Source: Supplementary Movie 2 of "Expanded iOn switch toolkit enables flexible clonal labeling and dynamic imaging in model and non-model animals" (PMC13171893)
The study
The authors develop iOn switch plasmids, whose fluorescent reporter is designed to be expressed only after piggyBac transposase integrates it into the genome, and test them for labeling and imaging cells in several vertebrates.

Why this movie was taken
It compares an integration-coupled reporter with a conventional plasmid reporter during live imaging. Wild-type mouse embryos were electroporated at E14 with CAG::GFP (conventional episomal plasmid, green) and iOn CAG∞RFP (integration-dependent, red); cells carrying both signals can look yellow or orange. Brains were dissected at E16 and coronal cortical slices (300 µm) cultured and filmed by confocal microscopy with a 20× objective, as maximum projections of z-stacks. Single merged panel; no anatomical regions are labelled. The printed clock runs from 00:00:00 to 20:00:00 over 121 frames, consistent with the stated 10 min interval. Scale bar 100 µm.

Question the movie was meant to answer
How do labelled cells in the slice behave over time, and how does the brightness of the green and red reporters compare between cells, across the field and through the recording?

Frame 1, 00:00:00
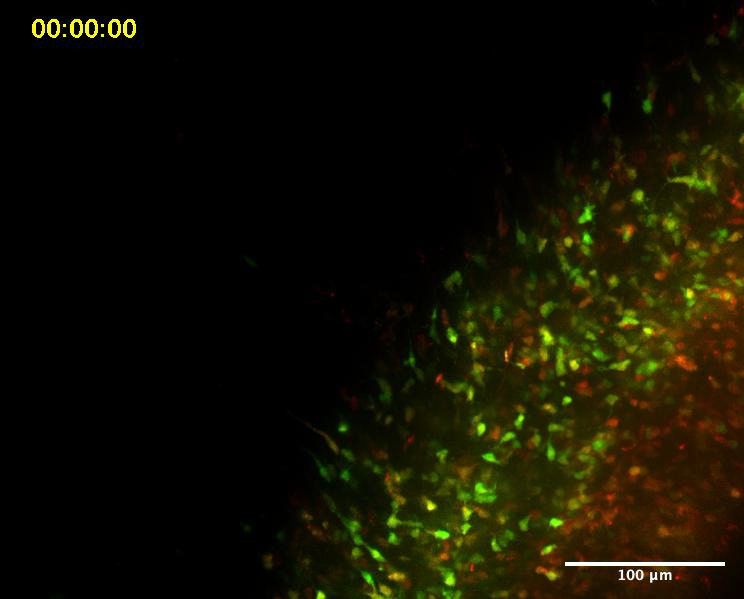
The embryonic cortex builds its neurons from radial glia lining the ventricle: these divide, and their daughters pass through a multipolar stage in the subventricular and intermediate zones, then typically become bipolar and migrate toward the pia. Electroporation at E14 loads DNA into ventricular progenitors, so two days later the slice should hold progenitors and recent progeny together. GFP comes from an episome that is not reliably copied and thins out with each division, whereas RFP requires piggyBac insertion and should then be inherited; their ratio can therefore reflect division history, though plasmid uptake, integration number and time since RFP switched on also matter.

At the start, labelled cells already form a dense band. Many are short and irregular with stubby processes, as expected of multipolar cells, while several along the outer margin are spindle-shaped with a thin process reaching into unlabelled tissue, which is probably the pial side. GFP dominates many cells in the band, but neighbours range from GFP-rich through co-labelled to RFP-rich. On the opposite, probably ventricular, side RFP prevails over weak GFP, consistent with dilution in cycling progenitors, although out-of-focus RFP haze there blurs individual cells. Movement and changes in brightness cannot be judged yet.

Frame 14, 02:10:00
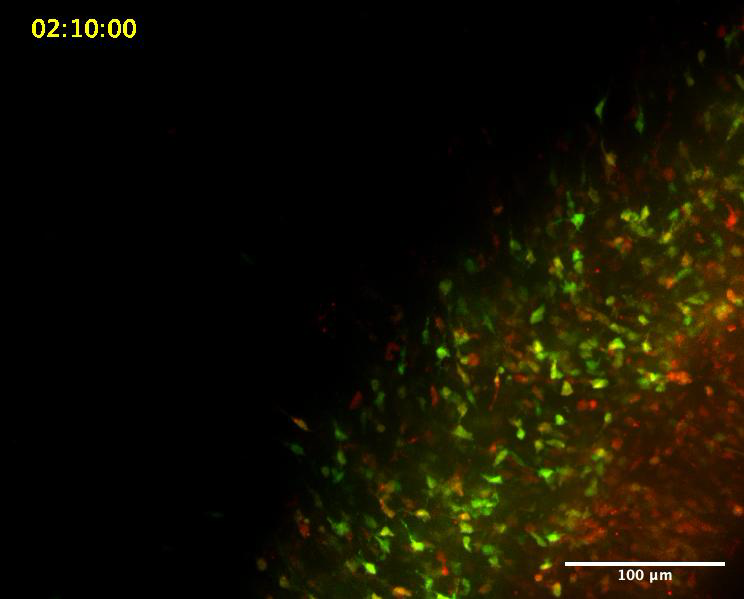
The young neurons are already moving, and cells at the two stages behave differently. At the outer margin, a co-labelled spindle-shaped cell advances toward the probable pial side: its soma travels roughly 20 µm in just over two hours while the process ahead of it shortens, as in a bipolar neuron pulling its nucleus forward. Nearer the top of the band, another co-labelled cell becomes distinctly elongated by about one hour and keeps a thin outward process, perhaps a multipolar-to-bipolar transition.

Within the band, most cells instead shuffle and remodel. A prominent GFP-rich multipolar cell changes its branches yet keeps nearly the same place apart from slight tissue drift, suggesting exploration without directed travel. In other work, multipolar cells likewise extend and retract processes before polarising.

The GFP/RFP mosaic shows no clear population-wide shift. Two hours is probably too short for dilution or new RFP to alter it visibly, and I cannot confidently identify a division.

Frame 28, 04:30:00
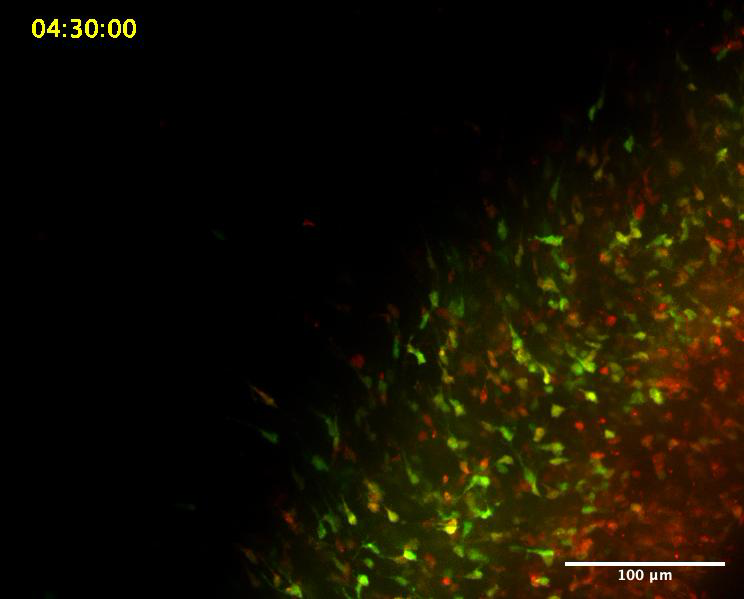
More of the young neurons now look polarised, and the bipolar ones advance in steps. The leading co-labelled cell at the outer margin barely moves at first while its leading process lengthens; its soma then advances about 10 µm between roughly 03:40 and 04:10. This extend-then-pull sequence suggests saltatory locomotion: in other work, the centrosome enters the leading process before microtubule motors and actomyosin bring the nucleus forward. A GFP-rich neighbour just behind it also elongates and heads outward, though slow tissue drift makes exact speeds uncertain.

Within the band, several GFP-rich or co-labelled cells acquire a single long outward process, probably leaving the multipolar stage. The prominent GFP-rich multipolar cell instead stretches sideways, so it has not committed to radial travel.

These behaviours occur in cells with different GFP/RFP ratios, so reporter balance does not simply mark migratory stage. The balance itself is starting to tilt: RFP-rich cells make up about 44% of detectable cells, against a third at the start, while GFP-rich cells fall from about 29% to 20%. The change is clearest in mid-band. Rising RFP, RFP-rich cells arriving and a small depth shift could all contribute.

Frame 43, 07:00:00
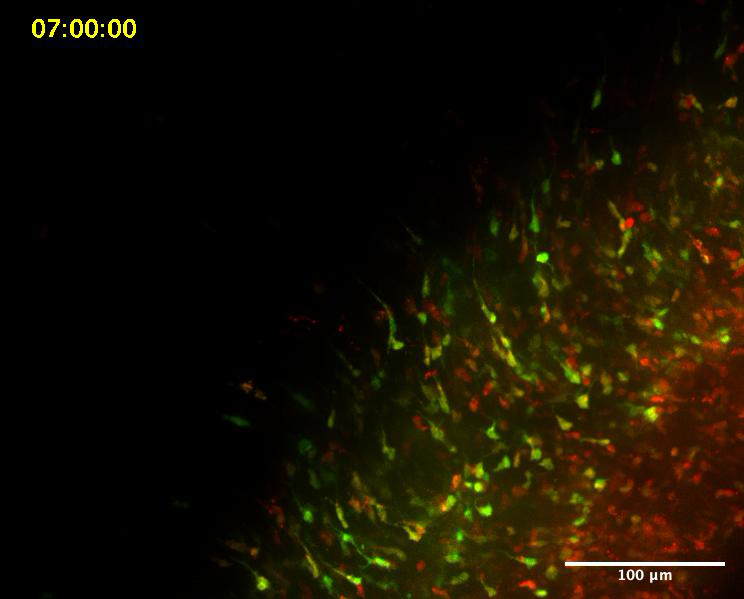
More young neurons are committing to radial migration. On the outer side of the band, a GFP-rich cell with short branches gains a dominant process, which reaches about 40 µm toward the probable pia while its soma advances roughly 10-15 µm. This is the clearest multipolar-to-bipolar transition so far. Deeper in, co-labelled neurons form a single file; the front one moves ahead with a fine leading process, leaving a gap. They may share a radial glial fibre, but none is visible.

At the margin, the former leader loses its spindle shape from about 05:40 and becomes a broken, beaded remnant, probably degenerating, although part of it may have left the imaged depth. Its GFP-rich neighbour still advances about 20 µm.

The prominent GFP-rich multipolar cell retracts its branches and is round by 07:00. This could be mitotic rounding, a pause or stress; no daughters are visible.

The GFP/RFP mosaic shows no clear shift, so migration progresses without an evident change in reporter balance.

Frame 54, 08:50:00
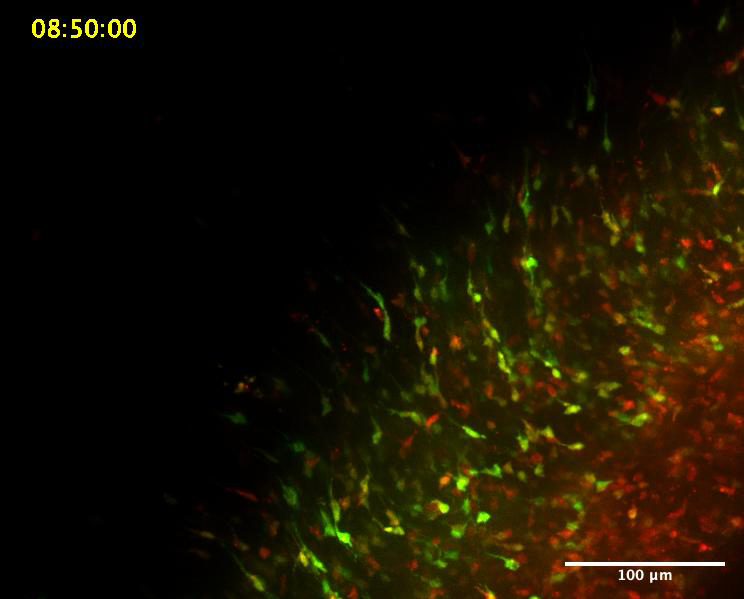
Single migrating neurons are alternating travel with pauses while more cells polarise behind them. In the co-labelled file, the front soma advances about 12-15 µm by roughly 08:00, slow leftward tissue drift included. It then stalls, compact behind its thin leading process, as followers separate into distinct cells. Their unequal steps suggest that each neuron times its own nuclear movement, even if they share a guide. The GFP-rich neuron that recently polarised draws its bulky soma into a spindle while its leading process shortens, consistent with forward pulling of the nucleus.

In mid-band, a branched GFP-rich cell becomes an oblique spindle by about 08:00. The cell that had rounded by 07:00 regains an outward extension without visible daughters, making a pause more likely than mitosis.

At the margin, the beaded remnant stays put as scattered puncta, strengthening degeneration, and its GFP-rich neighbour has nearly stopped. An RFP-rich cell in the outer band rounds into a smooth ball about 8 µm across by 08:30, then is gone at 08:50, with only faint puncta at its place; it may have burst, left the imaged depth or moved off, and no daughters are seen. Some RFP-rich cells are elongated too, and the reporter mosaic shows no clear population-wide shift in this interval.

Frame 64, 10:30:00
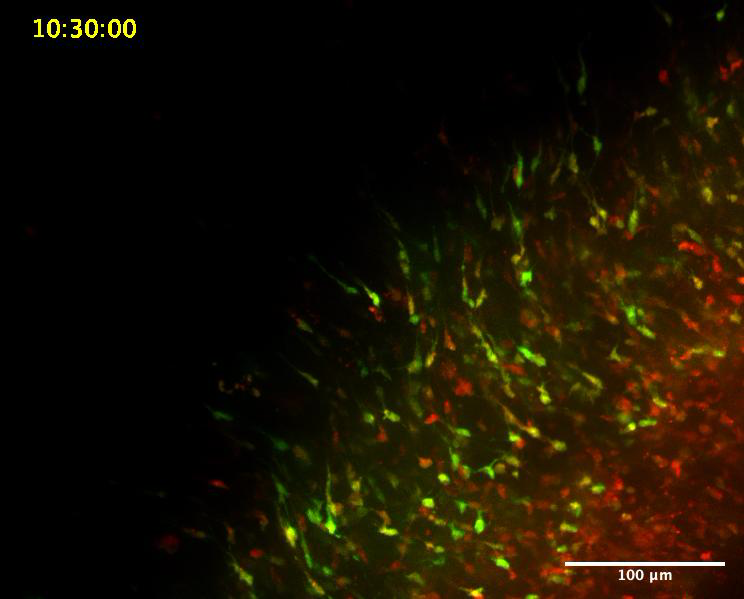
Deep, co-labelled neurons now complete a full step of locomotion. Nearer the ventricle, one extends a long outward process by about 09:20-09:40. Its soma moves some 15-20 µm, slight tissue drift included, mostly by 10:00, then sits compact with the process shortened: extend, pull, pause. Beside it, an irregular co-labelled group draws out long oblique processes toward the probable pia, so polarisation is spreading to cells deeper in the band.

Travel and waiting remain individual. In the co-labelled file the front soma still stalls, and by 10:00 it forms a V, perhaps a branching leading process or a second cell arriving, while followers stretch behind it. The bulky GFP-rich spindle near the margin separates into two bodies, the outer with a process of about 30 µm. These were probably two overlapping neurons, so the earlier reading of one cell reshaping is less certain; division cannot be excluded.

Elsewhere GFP-rich cells stay branched. GFP-rich, co-labelled and RFP-rich cells still intermix, with no clear population-wide shift.

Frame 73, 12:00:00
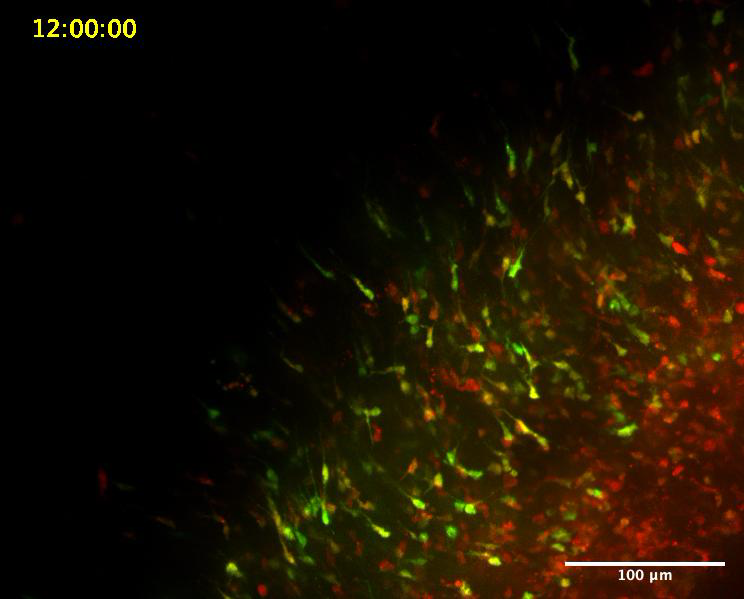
The crowded co-labelled file is breaking up as its neurons move independently. The V at its front is gone by 11:00: one arm becomes a spindle about 15 µm nearer the probable pia, drift included, favouring two overlapping cells over one branched leading process. Behind it, a long body gives way to a compact, bright soma that lingers, perhaps a neuron shortening its process between steps, although a small depth shift could mimic this.

Deeper cells continue to polarise. One co-labelled neuron tapers into a long outward process by 12:00 while its soma barely moves, the extension phase before nuclear pulling. A bulky GFP-rich cell nearer the margin sharpens into a spindle and advances several micrometres.

Exploration persists beside this travel: a GFP-rich group fans out fine branches near 11:00, then compacts by 11:20 without clear outward movement. An RFP-rich body also elongates radially, then lies sideways, if it is the same cell. Every reporter mixture is still present, but the balance has moved: RFP-rich cells now form about half of detectable cells (46% at 10:30, 33% at the start). The rise is in mid-band, which GFP-bearing neurons have been leaving for the outer zone.

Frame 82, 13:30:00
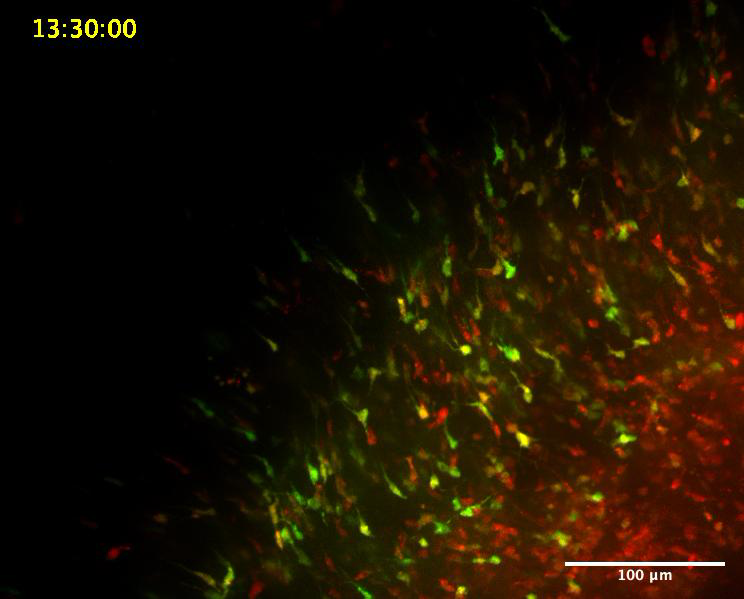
Two kinds of movement now stand apart: slow radial steps by young neurons and a fast sideways glide by an RFP-rich cell. At the margin, GFP-rich and co-labelled spindles advance roughly 10 µm toward the probable pia, processes first. Mid-band, a broad co-labelled cell draws into a compact soma with one thin outward process, probably completing polarisation.

The RFP-rich body that lay sideways rounds up, holds until about 13:00, then elongates and moves some 20-25 µm by 13:30, a little of it drift, across rather than along the radial axis. No daughters appear. Near the margin, another RFP-rich body shifts about 25 µm by 12:20, if it is the same cell. A glide of over 20 µm in about 20 minutes is far faster than the 2-4 µm/h reported for multipolar neurons (PMC4231986), so an ordinary multipolar cell is unlikely. A microglial cell that engulfed RFP-labelled debris, or another fast tangentially migrating cell, would fit better.

Deeper, two co-labelled lobes close into one compact body, either a nucleus entering a swelling ahead of it or two cells overlapping. The lingering bright soma still waits, and the reporter mosaic shows no clear population-wide shift in this interval.

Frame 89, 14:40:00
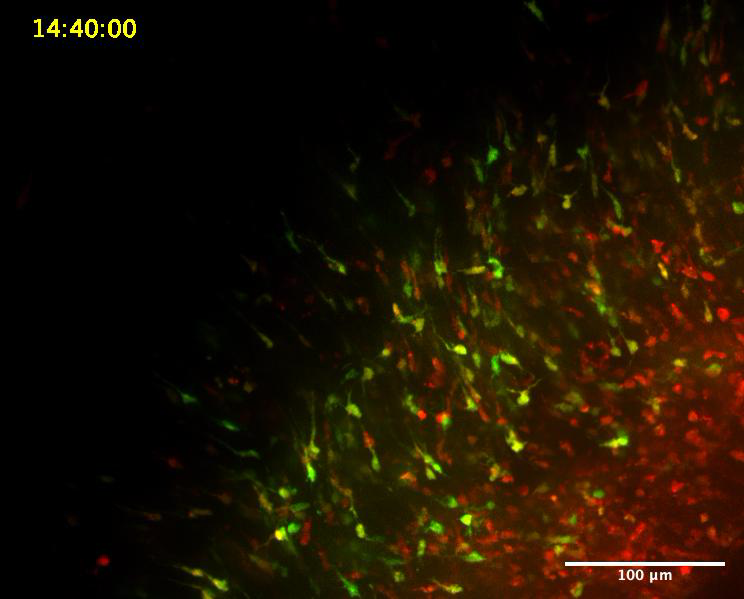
Polarity is proving reversible: some young neurons align for migration while others return to exploring. On the ventricular side of mid-band, a neighbouring co-labelled pair that lay mostly sideways turns radial after about 14:00, and each cell ends with a thin outward process. By contrast, a bright co-labelled cell with one outward process draws it in by 13:50, then regrows several branches, including one sideways, without advancing. A sprawling cell deeper in also retracts and compacts by 14:00, with no visible daughters.

Near the margin, spindles advance roughly 5-15 µm beyond slow drift, and a GFP-rich neuron lower in the band extends a process of about 35 µm. The bright lingering soma still waits.

The gliding RFP-rich body, if the same cell, backs about 10 µm toward the ventricle, extends an outward process by 14:20, then apparently returns, so its motion is not steadily tangential. RFP-rich puncta form a ring by 14:30, possibly a debris-filled phagocyte or fragmenting cell. The reporter mosaic shows no clear shift.

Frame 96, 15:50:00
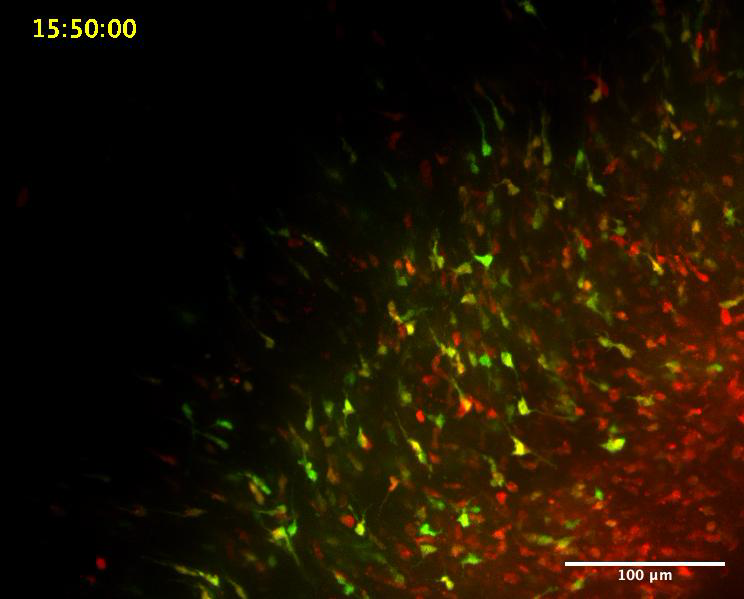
Young neurons mostly re-establish polarity here without much soma travel. The bright co-labelled cell that had returned to branching withdraws its arms by 15:00, then grows one thin outward process, about 25-30 µm long by 15:40, while its soma stays put. The bright neighbour on its ventricular side also compacts behind an outward process, yet holds a sideways extension by 15:50. Near the margin a GFP-rich cell grows a process of roughly 25 µm with little soma movement. These may be searching for guidance before nuclear pulling. A co-labelled pair that had just turned radial keeps its alignment: the two bodies lie in tandem along the radial axis from about 14:50, and the outer one sends a process of about 30 µm toward the probable pia by 15:30.

An RFP-rich body, perhaps the earlier glider, moves 20-25 µm tangentially by 15:20 while neighbours stay still. It stops against a co-labelled spindle and spreads over it, which could be microglial contact or merely overlap in projection. The ring of RFP puncta persists to 15:30, then loosens and dims. RFP-rich cells hold at about half of the detectable cells, so reporter balance changes little in this interval.

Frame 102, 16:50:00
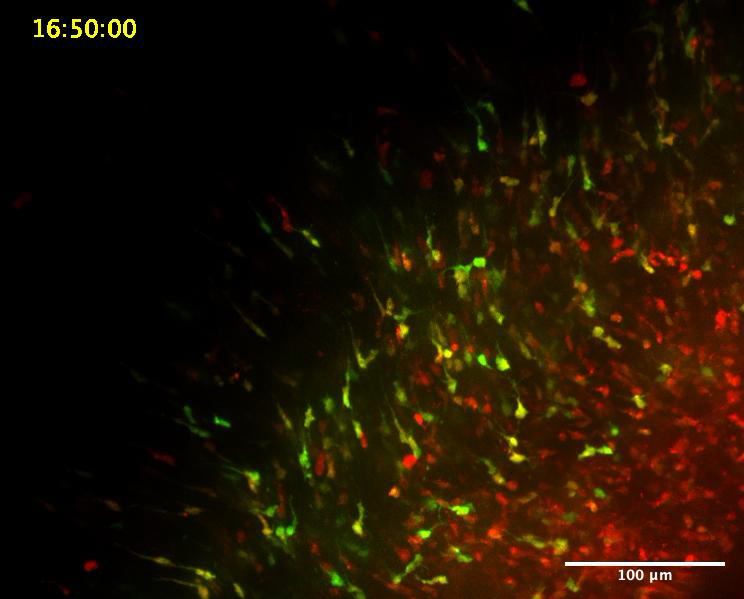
The fastest cells here are RFP-rich, and they travel independently of the neurons' stepwise radial programme. The body that had spread over a co-labelled spindle detaches by 16:10, stretches into a tailed shape and moves about 45-50 µm, mainly tangentially, before rounding beside a second spindle by 16:50. The first spindle remains intact and advances roughly 10-15 µm outward, so the two were separate cells in contact or overlapping. Covering that distance in about 50 minutes, the cell is more than ten times faster than reported multipolar neurons (2-4 µm/h, PMC4231986). Restless movement between neighbours fits microglia or macrophages, and in other work in utero electroporation raised the number of activated cells of this kind in the cortex within a day or two (PMC5998590). The fairly uniform RFP fill could instead mark a fast, electroporated migrating cell. Another RFP-rich body, if correctly followed, travels about 40 µm toward the probable pia.

By contrast, the bright cell that regrew one outward process keeps it, yet its soma scarcely moves: polarity alone does not trigger nuclear pulling. Its ventricular-side neighbour loses the sideways extension and forms two lobes, perhaps soma and swelling, overlapping cells or daughters. Deeper, a compact GFP-rich cell stretches sideways, still exploring. The reporter mosaic shows no clear population-wide shift in this interval.

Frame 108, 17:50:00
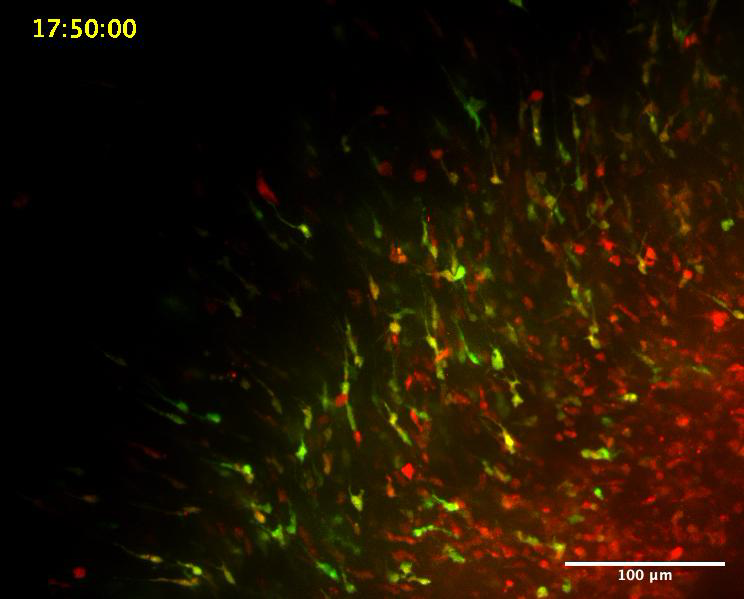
Nuclear pulling is now following polarisation in some neurons. In the bright two-lobed co-labelled cell, the lobes stay distinct until about 17:20-17:40, then merge by 17:50 into one tapered soma with a long outward process. The rear lobe closes onto the front one, which fits a nucleus entering the swelling ahead of it and makes daughters less likely, though two overlapping cells remain possible. Near the margin, a GFP-rich soma condenses about 20 µm nearer the probable pia, leaving a thin tail, unless two bodies overlap.

Other neurons remain plastic. The bright cell just outward of the merged one forks its leading process by 17:00, then shortens it and ends multi-armed, having advanced only about 10 µm, drift included. Nearby, a rounded GFP-rich cell grows a fine outward process of 30-40 µm from about 17:10. A third GFP-rich soma shifts sideways along its lateral extension, so nuclear movement need not be radial.

At the margin an RFP-rich cell leaves a co-labelled neuron's leading process and glides about 20 µm outward, almost along the radial axis, by 17:30 before pausing, so these fast cells are not confined to tangential travel. The reporter balance also moves: RFP-rich cells reach about 57% of detectable cells, and rise from 55% to 63% in mid-band within the hour.

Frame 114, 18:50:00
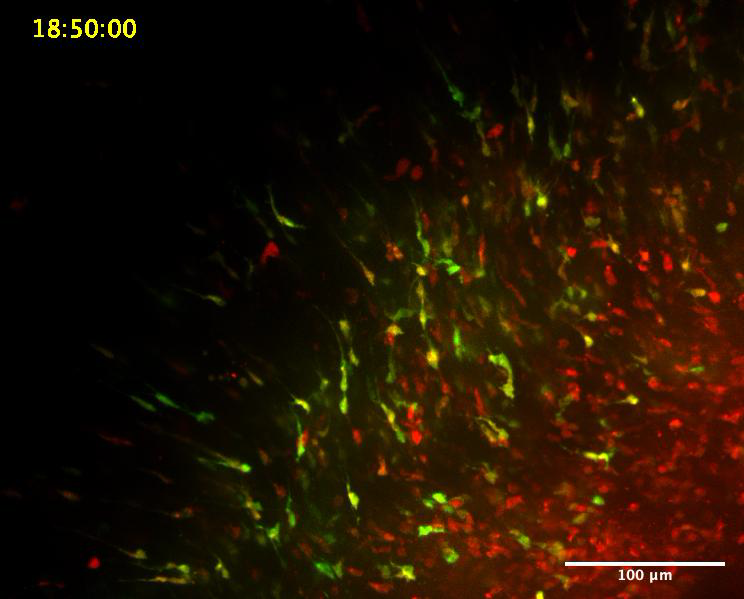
The neurons keep switching between polarised and exploratory shapes, so a nuclear pull does not commit a cell to continued travel. The bright co-labelled cell whose lobes had merged holds its soma nearly still until about 18:30, then loosens into a broader two-stranded form by 18:50, perhaps a splitting leading process or a second cell overlapping. The multi-armed cell ahead of it advances about 10 µm by 18:00, and its fine outward arms reach a GFP-rich neighbour that bends toward it; their outlines become continuous by 18:50. This is probably contact or overlap, since fusion would be unusual.

Lower in the band, a multipolar GFP-rich cell tapers behind one outward process with little soma movement.

At the margin, the RFP-rich glider reverses, passes over a co-labelled neuron's leading process and travels about 38 µm back into the tissue: nearly 30 µm of this is inward and about 24 µm along the margin. The neuron stays intact, turns its process outward and advances 10-15 µm, so these are separate cells. Turning back within an hour looks more like surveying than directed migration. Another RFP-rich body mid-band moves 20-25 µm. The reporter mosaic shows no clear shift in this interval.

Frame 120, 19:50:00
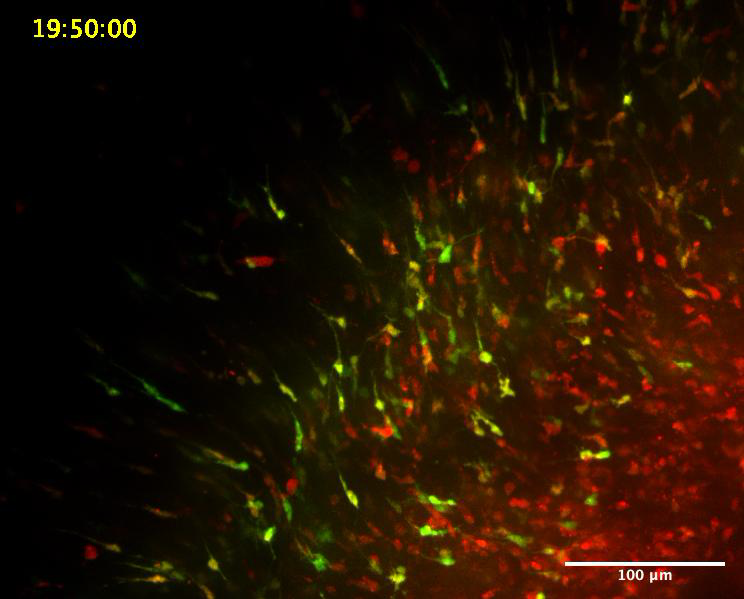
The two bright neurons whose outlines had merged now part, confirming close contact or overlap rather than fusion. Only a thin strand links them by about 19:20-19:30. The outer, GFP-rich cell rounds up behind an outward process of at least 40 µm while its soma barely moves, so it has polarised but not yet pulled its nucleus. Its co-labelled follower stays branched, so close neighbours adopt different states.

Deeper, a bright sideways body shortens into a bar, then resolves by 19:30 into a co-labelled and a more GFP-rich part. Unequal reporter content favours two overlapping cells over newly divided sisters, which should share cytoplasmic fluorescent protein, though division is not excluded.

At the margin, a co-labelled neuron loses its sideways arm and tapers behind one outward process, while GFP-rich spindles nearby advance roughly 10 µm. The RFP-rich glider creeps under 10 µm, compact, until about 19:20-19:30, then elongates and turns back about 14 µm, partly outward and partly along the margin. Reporter balance barely moves in this hour, but over the recording it has changed greatly: RFP-rich cells have gone from about a third to 57% of detectable cells, and GFP-rich cells from 29% to 11%. Strong differences between neighbours therefore persist on top of a slow population shift toward RFP.

